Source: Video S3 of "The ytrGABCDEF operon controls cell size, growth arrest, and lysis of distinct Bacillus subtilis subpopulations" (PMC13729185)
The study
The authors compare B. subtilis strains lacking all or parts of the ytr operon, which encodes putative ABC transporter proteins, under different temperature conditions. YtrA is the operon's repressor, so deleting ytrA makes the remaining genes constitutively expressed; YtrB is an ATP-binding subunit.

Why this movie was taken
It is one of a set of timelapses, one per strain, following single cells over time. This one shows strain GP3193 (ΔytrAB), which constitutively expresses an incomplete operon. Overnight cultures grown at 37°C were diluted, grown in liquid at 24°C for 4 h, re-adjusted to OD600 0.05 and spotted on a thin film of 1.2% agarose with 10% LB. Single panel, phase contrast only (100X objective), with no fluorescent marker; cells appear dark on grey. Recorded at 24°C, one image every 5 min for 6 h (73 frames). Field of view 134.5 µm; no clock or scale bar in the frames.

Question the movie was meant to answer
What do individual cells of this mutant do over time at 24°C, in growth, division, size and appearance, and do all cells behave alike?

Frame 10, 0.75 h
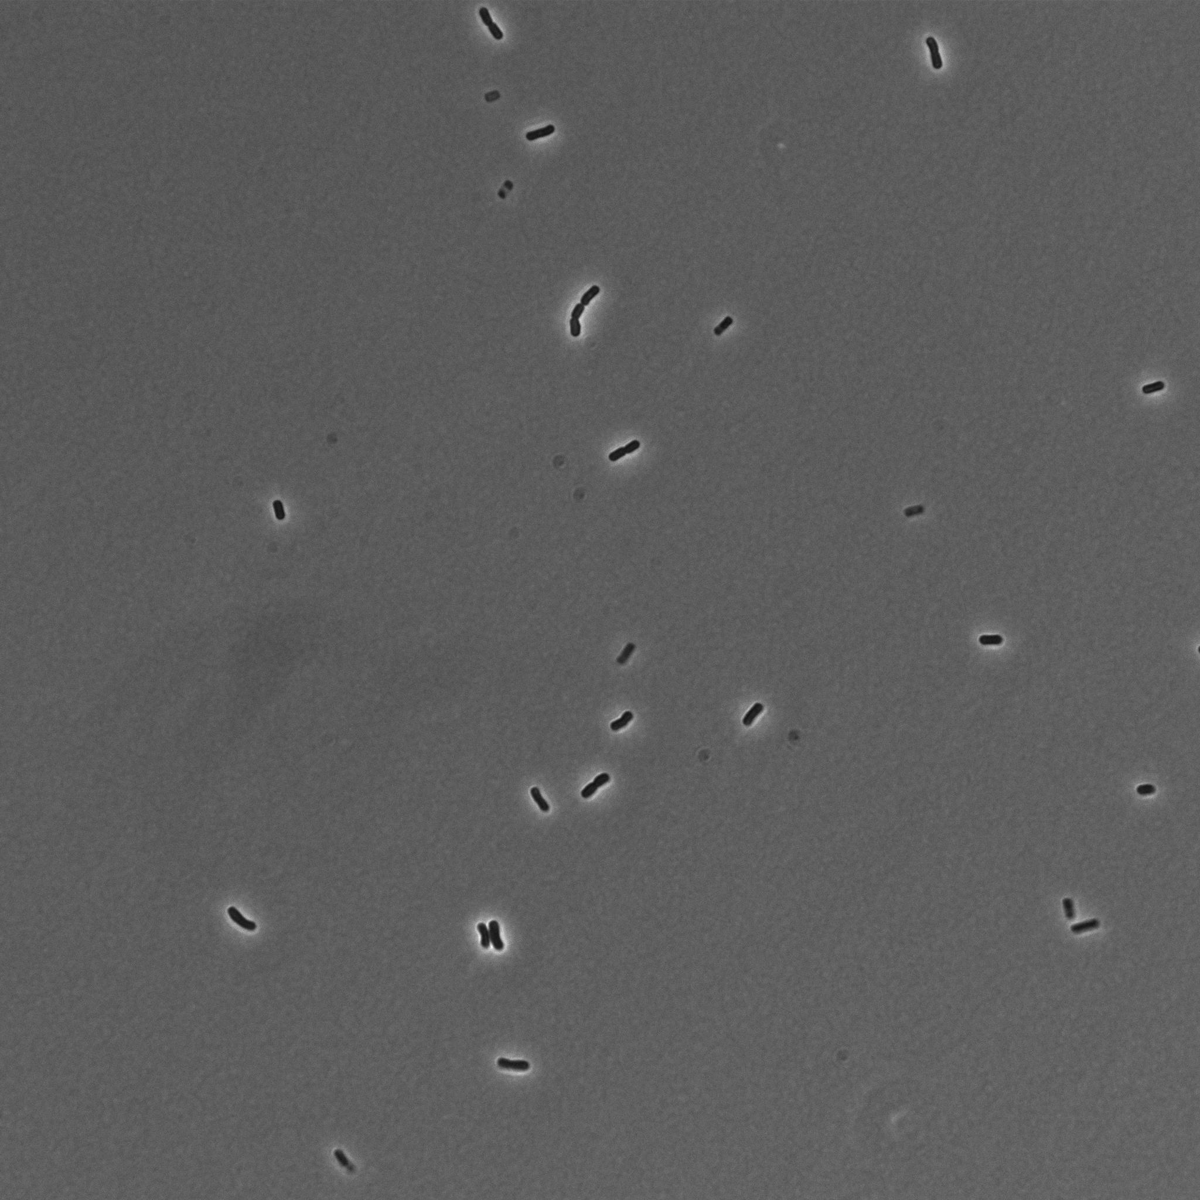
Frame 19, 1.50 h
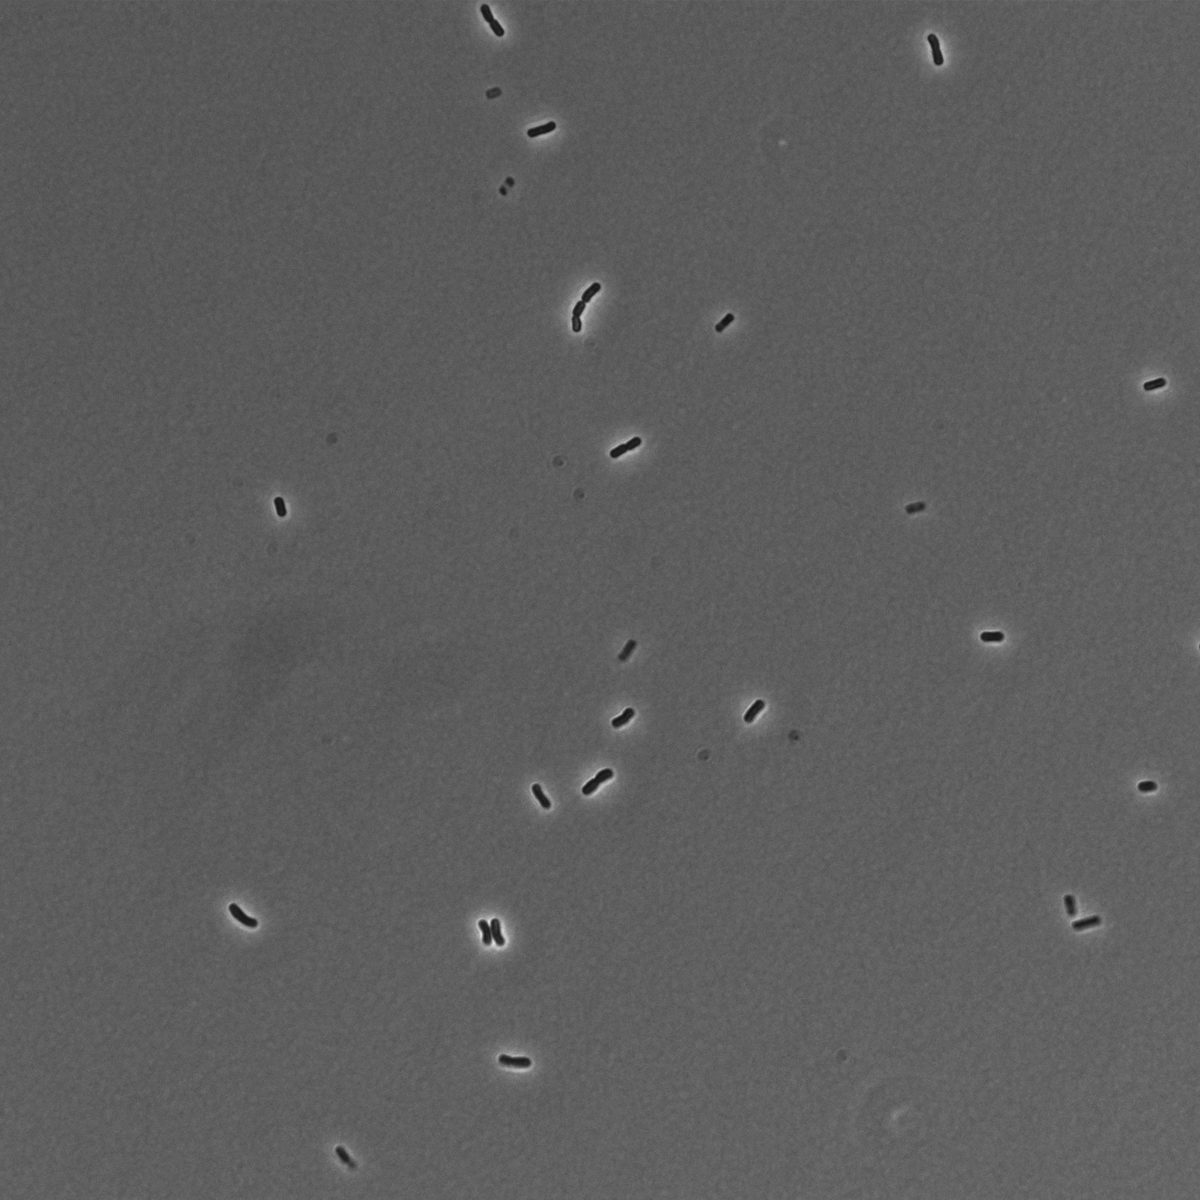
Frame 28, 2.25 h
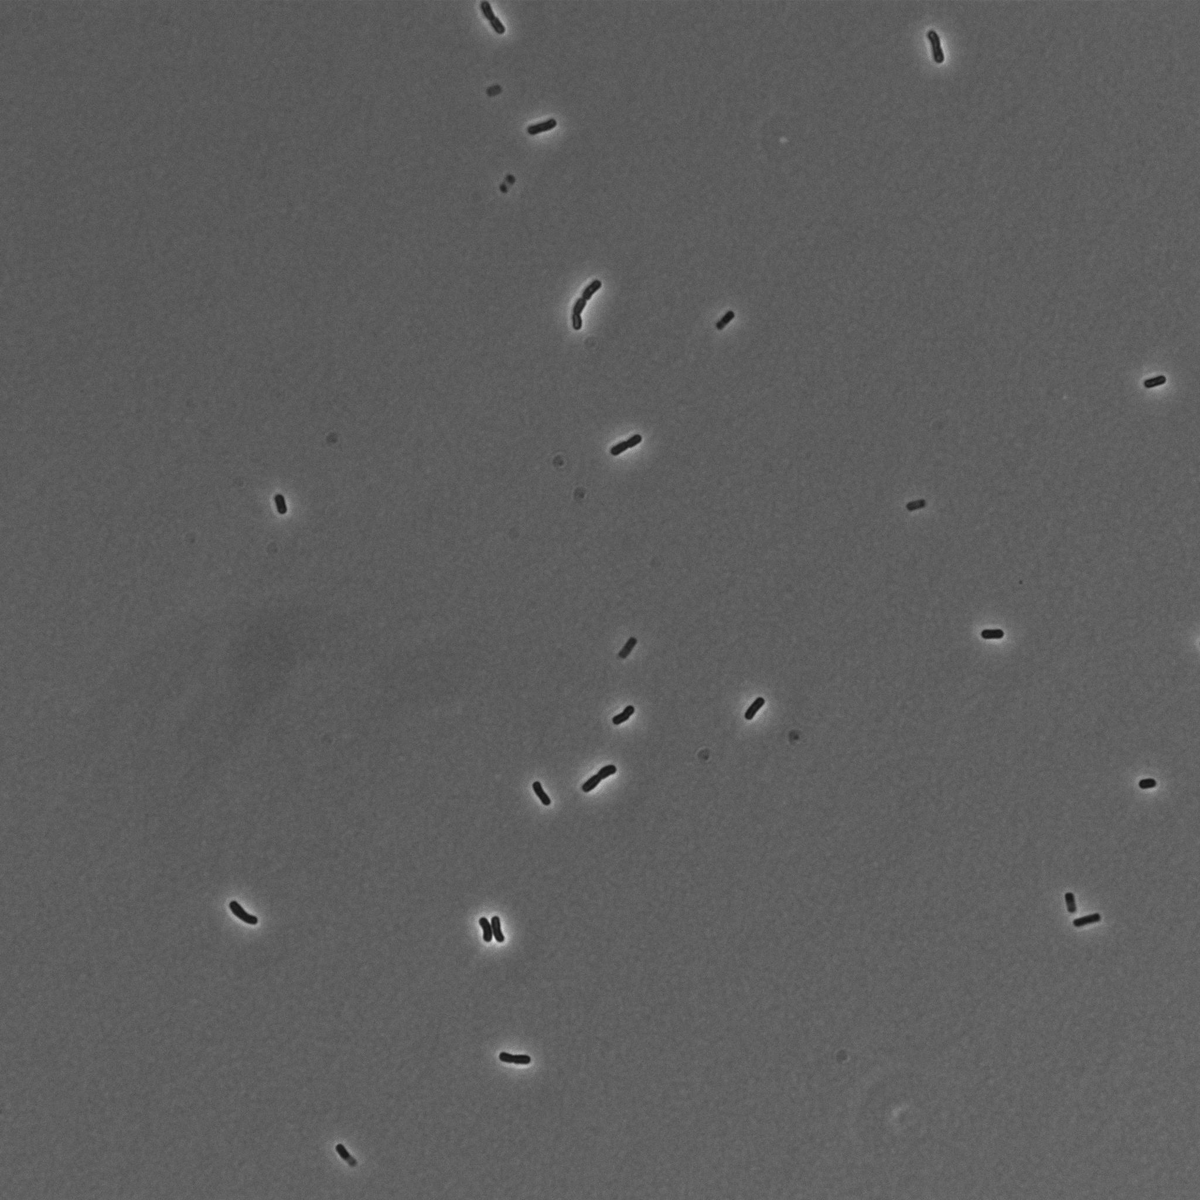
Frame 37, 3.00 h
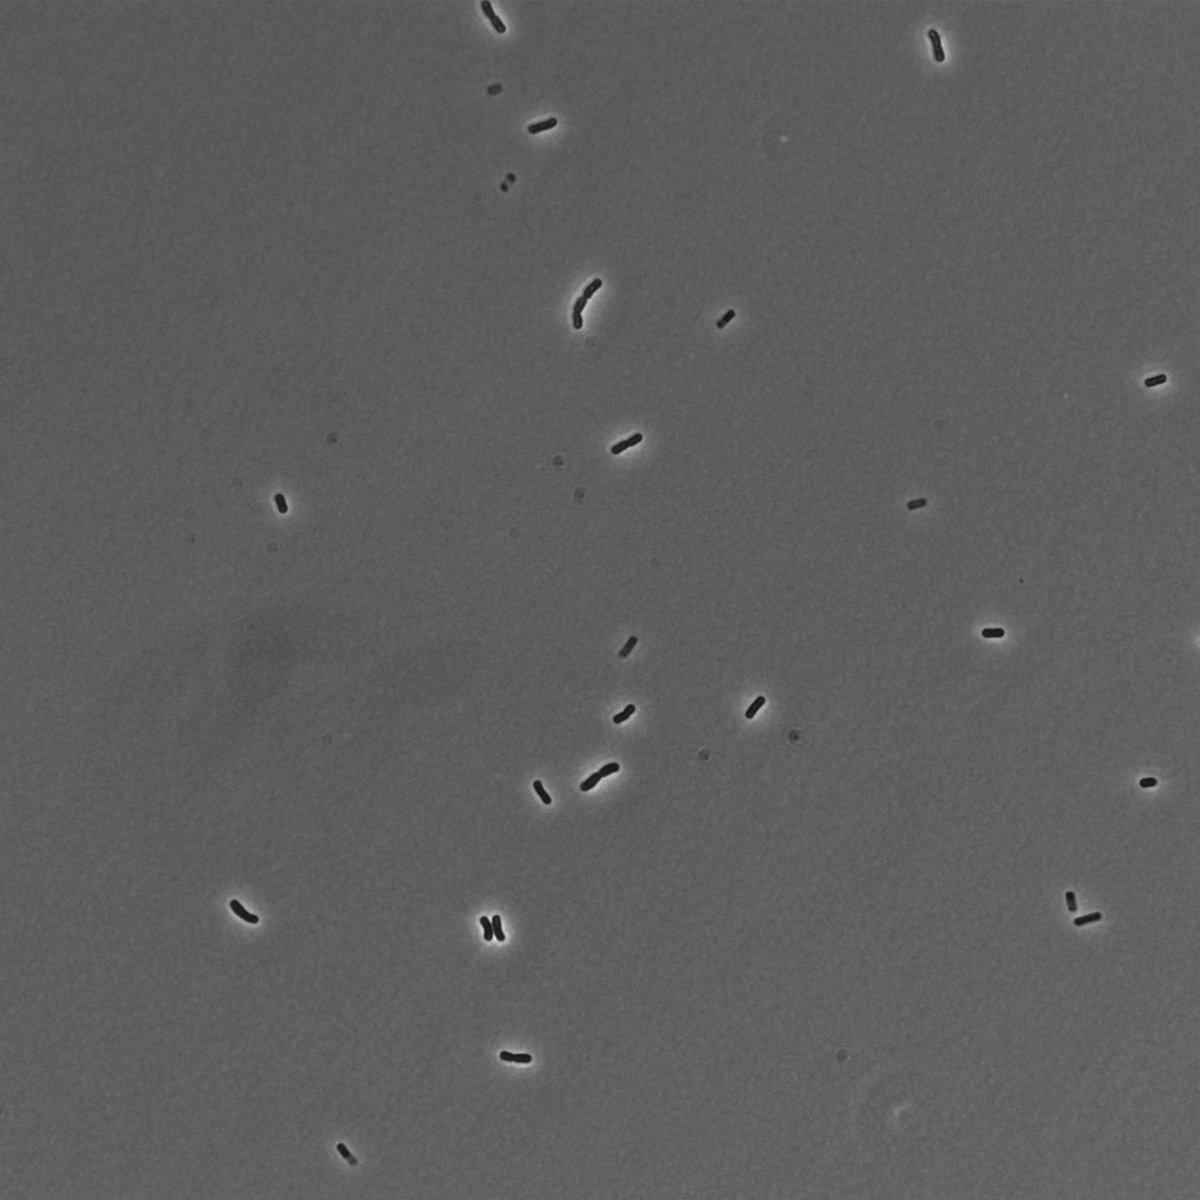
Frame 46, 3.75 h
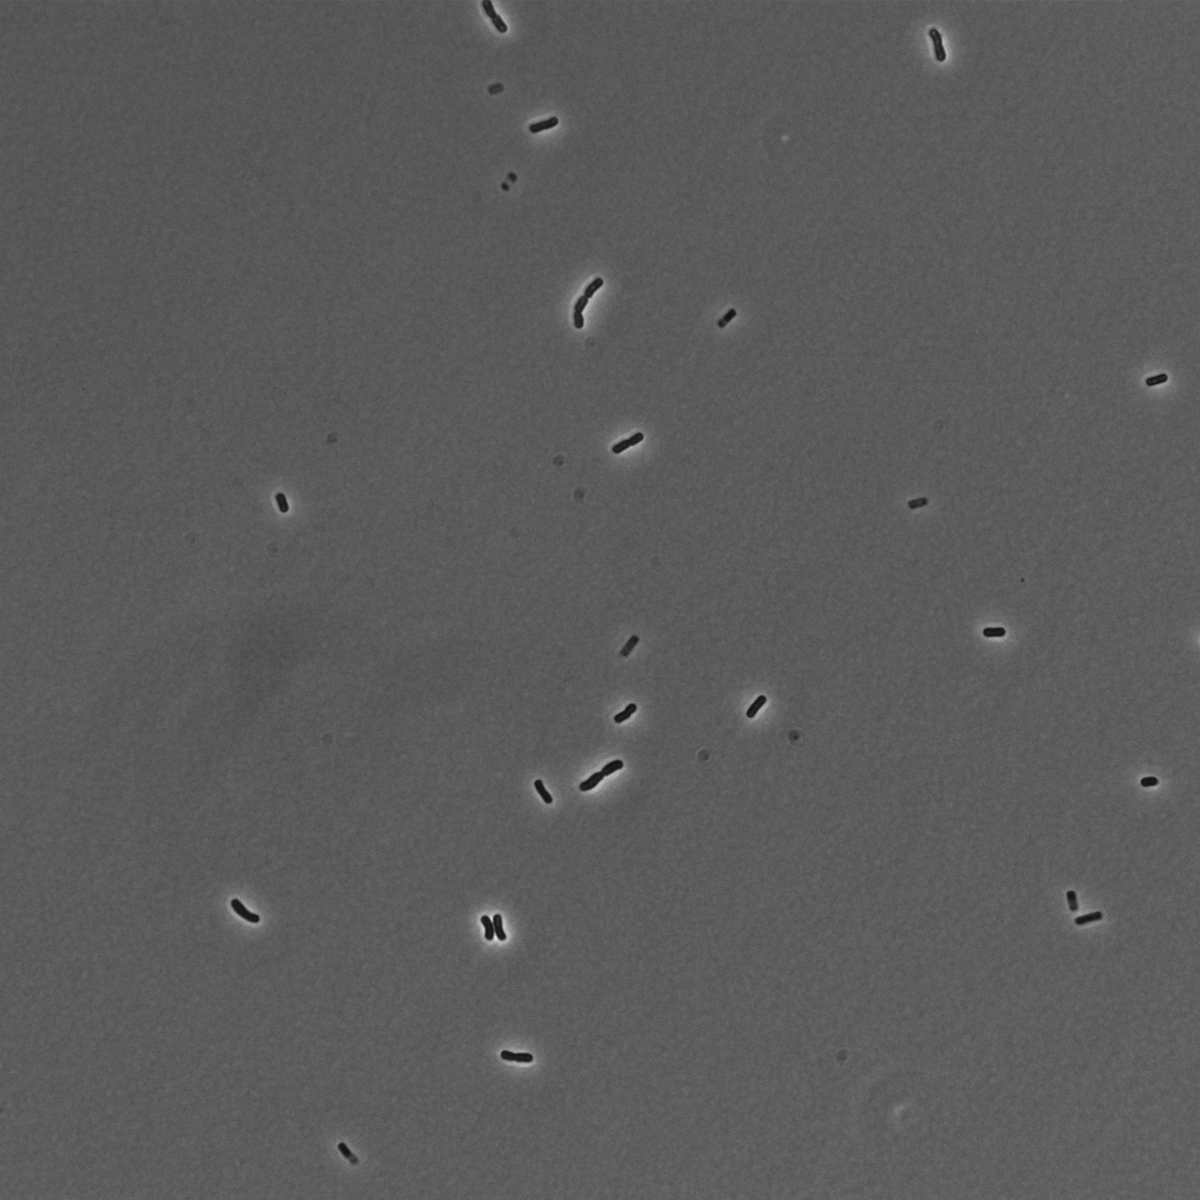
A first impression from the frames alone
Single compartments lose volume within one interval, then refill over half an hour to three hours. Seen: the chain's end cell shrinks by about a fifth and pales between 0.75 and 0.83 h while its joined neighbours stay dense, and is back near its original density by 3.75 h. The upper half of the top-right rod contracts at 1.00-1.08 h and mostly refills in about 30 min. Established: turgor stretches the wall, and regaining solutes usually needs a sealed, energised membrane. Inference: a transient, reversible membrane failure in living but non-growing cells. The background does not explain this, and it means arrest here is not simply death. An ABC transporter assembled without its ATP-binding subunit could in principle leave a faulty membrane component, but that is a guess.

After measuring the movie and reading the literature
Arrested bacterial cells abruptly shrink; one re-swells
In this slow-growing Bacillus mutant a few non-growing cells suddenly shrink within five minutes, and one of the five seen regains its size within about half an hour; the paling and later darkening do not show that cells emptied and refilled, because in this microscope a cell losing material can also turn darker.

What cannot be tested comes first: the movie has no dye, voltage or cytoplasmic marker, and the WT, ΔytrA and full-deletion movies hold almost no arrested cells. So neither membrane failure nor a role for the incomplete transporter can be shown here.

The contractions are real. Of 22 tracked objects, four show five abrupt steps; these are the only large ones in 1,452 measured steps outside two movie-wide jumps. The chain's end cell narrows by 11% between frames 10 and 11 while its neighbours do not change. The upper half of the top-right rod contracts at frame 14 and is back to its former width and nearly its former length by frame 20. The first reader missed the right cell of the H-shaped pair (frame 15), a rod (frame 66) and the top-right rod's lower half (frame 54).

The refilling claim is much weaker. Full size recovery occurred in one of five events here and one of eight across three movies. The chain end recovered partly. The H-pair cell gave mixed evidence: its area did not recover but its length crept up, partly at the frame-22 focus step. The frame-66 rod did not recover in 35 minutes.

Darkness cannot stand in for content. At frame 54 the compartment shrank and its core became darker while its halo fell by 43%. A ΔytrABE cell contracted, then darkened as its halo faded, never regained size, and lysed about two hours later. A simulation with assumed optics shows why: a very dense core looks pale and darkens as it thins out.

Using the halo as a rough mass gauge, three of eight events look like turgor loss with most material kept, three lose about half at once, and two are unclear. Against the first group, its halo still fell 4-17%, where the simulation predicts a slight rise. The likeliest account is turgor loss on the way to, or as part of, the lysis the paper reports, with one exception that re-swelled.

The source paper appears to show three of the sister-strain cells in Fig. S11B-D, as lysis, and static pale-cored ΔytrAB cells in Fig. S9. In what I read and viewed it describes neither the sudden contraction nor re-swelling. The nearest result, in antibiotic-treated bacteria, already includes turgor loss, condensation and brief re-swelling. What remains new is one drug-free re-swelling compartment, too little to build on without more movies.

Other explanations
1. Transient leak, resealing and true refilling (the reader's reading): about 20% as the general account. For: 1 of 8 events regains full size and the chain end regains part; H-pair axial span also creeps up. Against: 0 of 3 events in sister strains, frame-66 rod and H-pair area do not recover; darkness does not measure content here. Not excluded for the top-right compartment alone.
2. Ordinary stepwise autolytic lysis for all events: about 40%, overlapping with the best account. For: 3 of 8 lose much mass at once and one contracted cell lyses 2.25 h later. Against: the re-swelling compartment; three ΔytrAB contracted cells (chain end, top-right upper, H-pair) not overtly lysed by 6 h.
3. Focus, tilt or illumination: under 5% for contractions (neighbours unchanged); it does explain the frame-22 density step.
4. Pad drying or osmotic shift: under 5%; asynchronous and single-compartment.
5. Faulty Ytr membrane component: under 10%; no test; the fair controls are missing.

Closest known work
Nearest: PMC8055701 (opened, passages): antibiotic-treated E. coli, and B. subtilis for condensation, lose turgor by membrane damage and outflow, with phase-light regions; condensation is called irreversible, kanamycin-treated cells show length oscillations ascribed to swell-burst cycles, and about 10% of condensed ciprofloxacin cells briefly re-swell after hypoosmotic shock. Same: sudden turgor loss with rare re-swelling. Left as new: 1 drug-free, shock-free full re-swelling in a B. subtilis mutant. PMC13729185 (source, opened): same cells as lysis; lacks step kinetics and re-swelling. PMC8372035 (opened, passages): E. coli shrinks about 7% and recovers after imposed hyperosmotic shock. PMC13729164 (opened, passages): companion YtrG paper on small-cell lysis, no contraction or recovery in passages read. PMC5589764 (abstract only): endolysin-punctured B. subtilis cells die. PMC3839633: not open, not read.

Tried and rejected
Thresholded area alone: exaggerates volume loss when the core pales; edge width and axial span used. Core darkness as content: rejected after the frame-54 event (darker core, halo -43%). 'Contractions generally keep dry mass': narrowed to 3 of 8 after testing the remaining events. Whole-frame registration failed at frames 58-60; replaced by per-cell tracking. Brightening detector in growing cells: swamped by movement and division. ΔytrA candidate (154,334, frame 3): no contraction on viewing. Object (359,695) in WT, ΔytrA and ΔytrAE: fixed dust. Positive control: the halo test does find overt lysis.

